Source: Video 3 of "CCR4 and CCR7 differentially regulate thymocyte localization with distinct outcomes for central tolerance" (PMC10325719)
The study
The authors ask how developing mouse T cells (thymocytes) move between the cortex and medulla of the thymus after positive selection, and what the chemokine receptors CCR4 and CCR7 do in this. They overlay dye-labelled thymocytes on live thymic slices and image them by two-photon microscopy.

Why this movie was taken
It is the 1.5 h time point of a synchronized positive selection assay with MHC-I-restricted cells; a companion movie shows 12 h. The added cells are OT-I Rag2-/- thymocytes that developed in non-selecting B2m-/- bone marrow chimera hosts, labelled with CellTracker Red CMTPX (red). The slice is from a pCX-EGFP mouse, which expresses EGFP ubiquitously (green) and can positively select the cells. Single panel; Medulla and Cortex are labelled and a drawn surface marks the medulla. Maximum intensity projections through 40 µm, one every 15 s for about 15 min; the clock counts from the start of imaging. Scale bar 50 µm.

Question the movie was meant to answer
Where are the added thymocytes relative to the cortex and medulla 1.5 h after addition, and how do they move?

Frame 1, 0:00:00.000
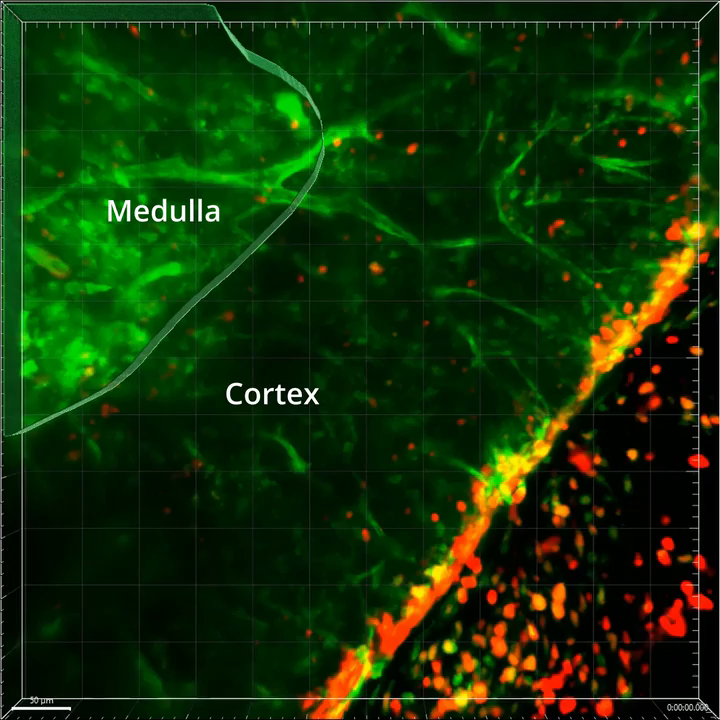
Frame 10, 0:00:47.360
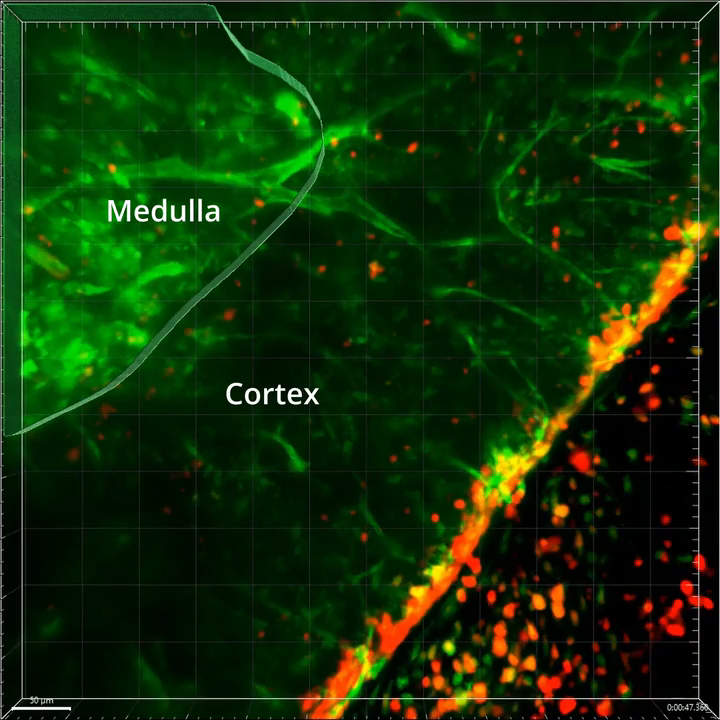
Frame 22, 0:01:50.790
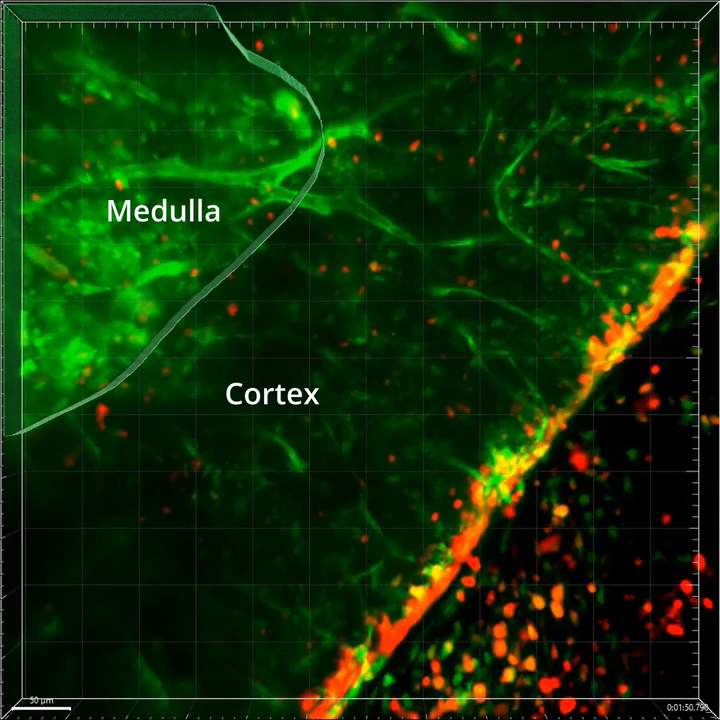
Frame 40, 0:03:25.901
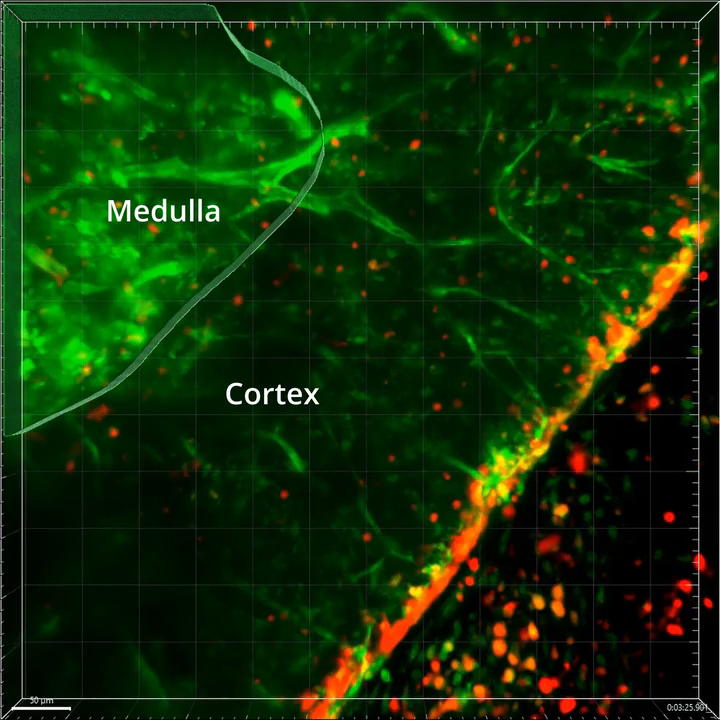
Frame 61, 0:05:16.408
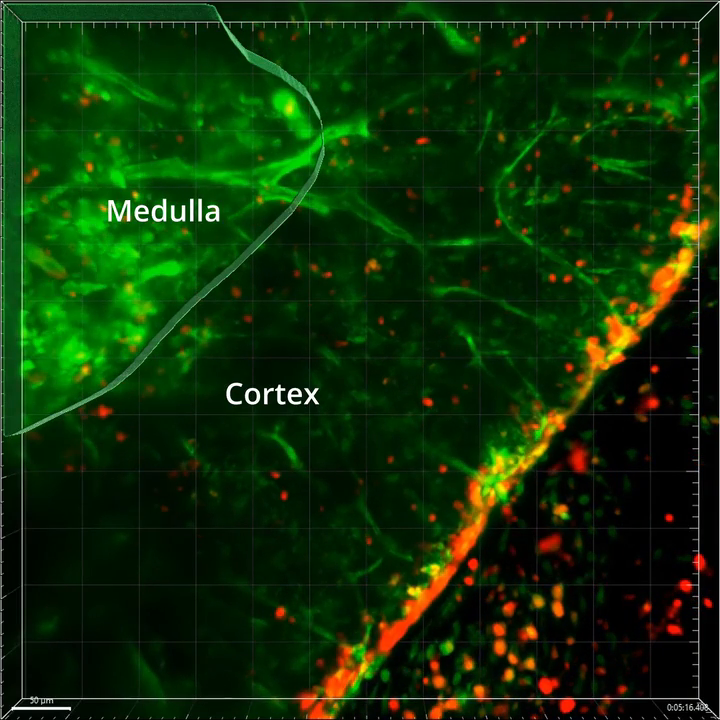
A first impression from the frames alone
OT-I thymocytes are already as dense per area in the medulla as in the cortex, and the medullary cells crawl more. Frames and notes: about 70% of cells within tissue are cortical, but roughly three times as much cortex is in view. In the 1:51-3:26 interval, about a third of followed medullary cells travelled over 10 µm, against about one in eight cortical cells. Established: cells held before selection should mostly lack medulla-directed chemokine responses and should crawl slowly. Inference: overlaid cells may enter the medulla directly through the cut surface, with local stroma then setting their speed. Alternatively, a fast-responding subset may already have moved in. If so, location may partly cause motility state rather than follow from it.

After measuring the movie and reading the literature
Unselected T cells already in medulla; speeds match
In one movie, 90 minutes after being laid on a thymus slice, MHC-I-restricted immature T cells are about as densely packed in the inner medulla as in the outer cortex, but those in the medulla do not crawl detectably more.

Immature thymocytes not yet positively selected are expected to stay in the cortex, and the paper's OT-II movie at 1.5 h fits that. The first reader said that OT-I cells at the same time are as dense in the medulla as in the cortex, and that the medullary ones crawl more. The tests that would settle the cause (counts by depth, counts soon after addition, receptor-deficient cells) cannot be run on this projected movie.

The density half holds, for one movie. On average 43 of 146 detected cells (29%) lie in a medulla that is 23% of the area counted, a ratio of about 1.35 whose interval includes 1 (0.98-1.82). Against well-imaged cortex, or counting only moving cells, it is about 0.95. Parity is the safe statement. The same counting gives 0.2-0.6 for OT-II at 1.5 h and 1.4-2.0 for OT-I at 12 h, so it can see a deficit or an excess.

The crawling half is not confirmed. In the stated interval 3 of 24 medullary and 9 of 79 cortical cells moved over 10 µm; 46 of 109 and 108 of 233 tracks spanned 10 µm. Displacement does not differ significantly at any lag. Against this, path speed was higher in medulla (p=0.003), so a modest difference remains possible. Medullary cells do move further in both 12 h movies, but those cells had 12 h in which to be selected.

How did they get in? Medullary counts rose from about 28 to about 53, yet two tracked cells crossed the border inward and none outward. Of 46 new medullary tracks that are not possible fragments, 43 began over 15 µm inside the border. Cells therefore appear through the depth of the slice, by surface entry or by focus drift; green structure decorrelates steadily, so I cannot tell which. Cells lacking CCR4 and CCR7 sit near a ratio of 1 in Figure 5B, so parity may be what unguided entry gives. Against that, cortical movers lean slightly towards the medulla (62 of 100), and OT-II cells do not reach parity.

The paper already says some OT-I cells are in the medulla at 1.5 h in this movie and credits the roughly 10% with baseline CCR4. That minority may be too small, but my arithmetic rests on one sparse OT-II movie, and the input cells were unsorted.

The location result is essentially the authors' own, made quantitative for one movie. That location sets motility has no support at 1.5 h. What remains is a small open question: why OT-I cells are not kept out when OT-II cells are.

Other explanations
1) Authors' account: about 10% of input cells already express CCR4 and enter the medulla. About 40%, probably contributing. For: more cortical movers end nearer the medulla (62/100, mean 4.1 +/- 1.6 µm; 66/104), which goes against purely unguided entry; density rises at 12 h. Against: only 2 crossings seen; and if the other 90% behaved like OT-II in Video 1 (ratio about 0.35), putting every CCR4+ cell in the medulla gives only about 0.75 (my arithmetic, one sparse movie).
2) Mature or host-derived cells in the unsorted whole-thymus suspension. About 10%. For: about 11% lie outside the DP+CD8SP gate in Fig 4-S1A. Against: CCR7+ 1-2% within it; medullary cells not fast.
3) Projection, depth or boundary artefact: about 10% as the source of parity itself. Red is weak in dark lower-left cortex (2.7 per 10^4 µm2), which explains 0.95 becoming 1.35. The outline is a surface seen in projection, so cells above or below the medulla may be counted in it.
4) First reader's idea that location sets motility: under 5% from this movie. The higher medullary displacement in both 12 h movies is compatible with it but equally with more mature cells being both medullary and fast.

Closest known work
Nearest is PMC10325719 (source, opened): same movie, already says some OT-I cells are in the medulla at 1.5 h and offers baseline CCR4. Left as new: the ratio near 1, the regional displacement comparison, and the count of border crossings, all in one movie.
PMC8116051 (passages read): OT-1 Rag2-/- cells from B2m-/- chimeras on selecting slices; speed and calcium at 3 and 6 h; regional density not in the passages read.
PMC4528182 (review, passages read): preselection DP cells accumulate near the medulla, perhaps by random migration; beside it rather than in it.
PMC6053179 (passages read): same slice method, CD4SP cells, medulla-enriched in a GPCR-dependent way; different stage.
PMC4105241 (listing only, not opened): CCR4 and CCR7 in the adult thymus.
Ehrlich 2009 and Ross 2014 are cited by the source; not found by my searches and unread, so prior reports there are possible.

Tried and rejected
First detector (red only) picked up grid lines and outline; replaced by red minus blue. The first mask left a gap at the outline that would break border-crossing tracks; redone with a continuous region. Detection loss against bright EGFP rejected with synthetic spots. Capsule-bound and bath cells masked out. My first figure of 97 of 106 deep track starts was inflated by fragments; corrected to 43 of 46. Higher medullary path speed not accepted, since displacement does not differ significantly at any lag (p 0.055 to 0.95). Lateral influx as the cause of the rising medullary count rejected (2 in, 0 out). Surface entry and z drift could not be separated in projections. Video 2's low ratio weakened when only moving cells were counted (0.94).

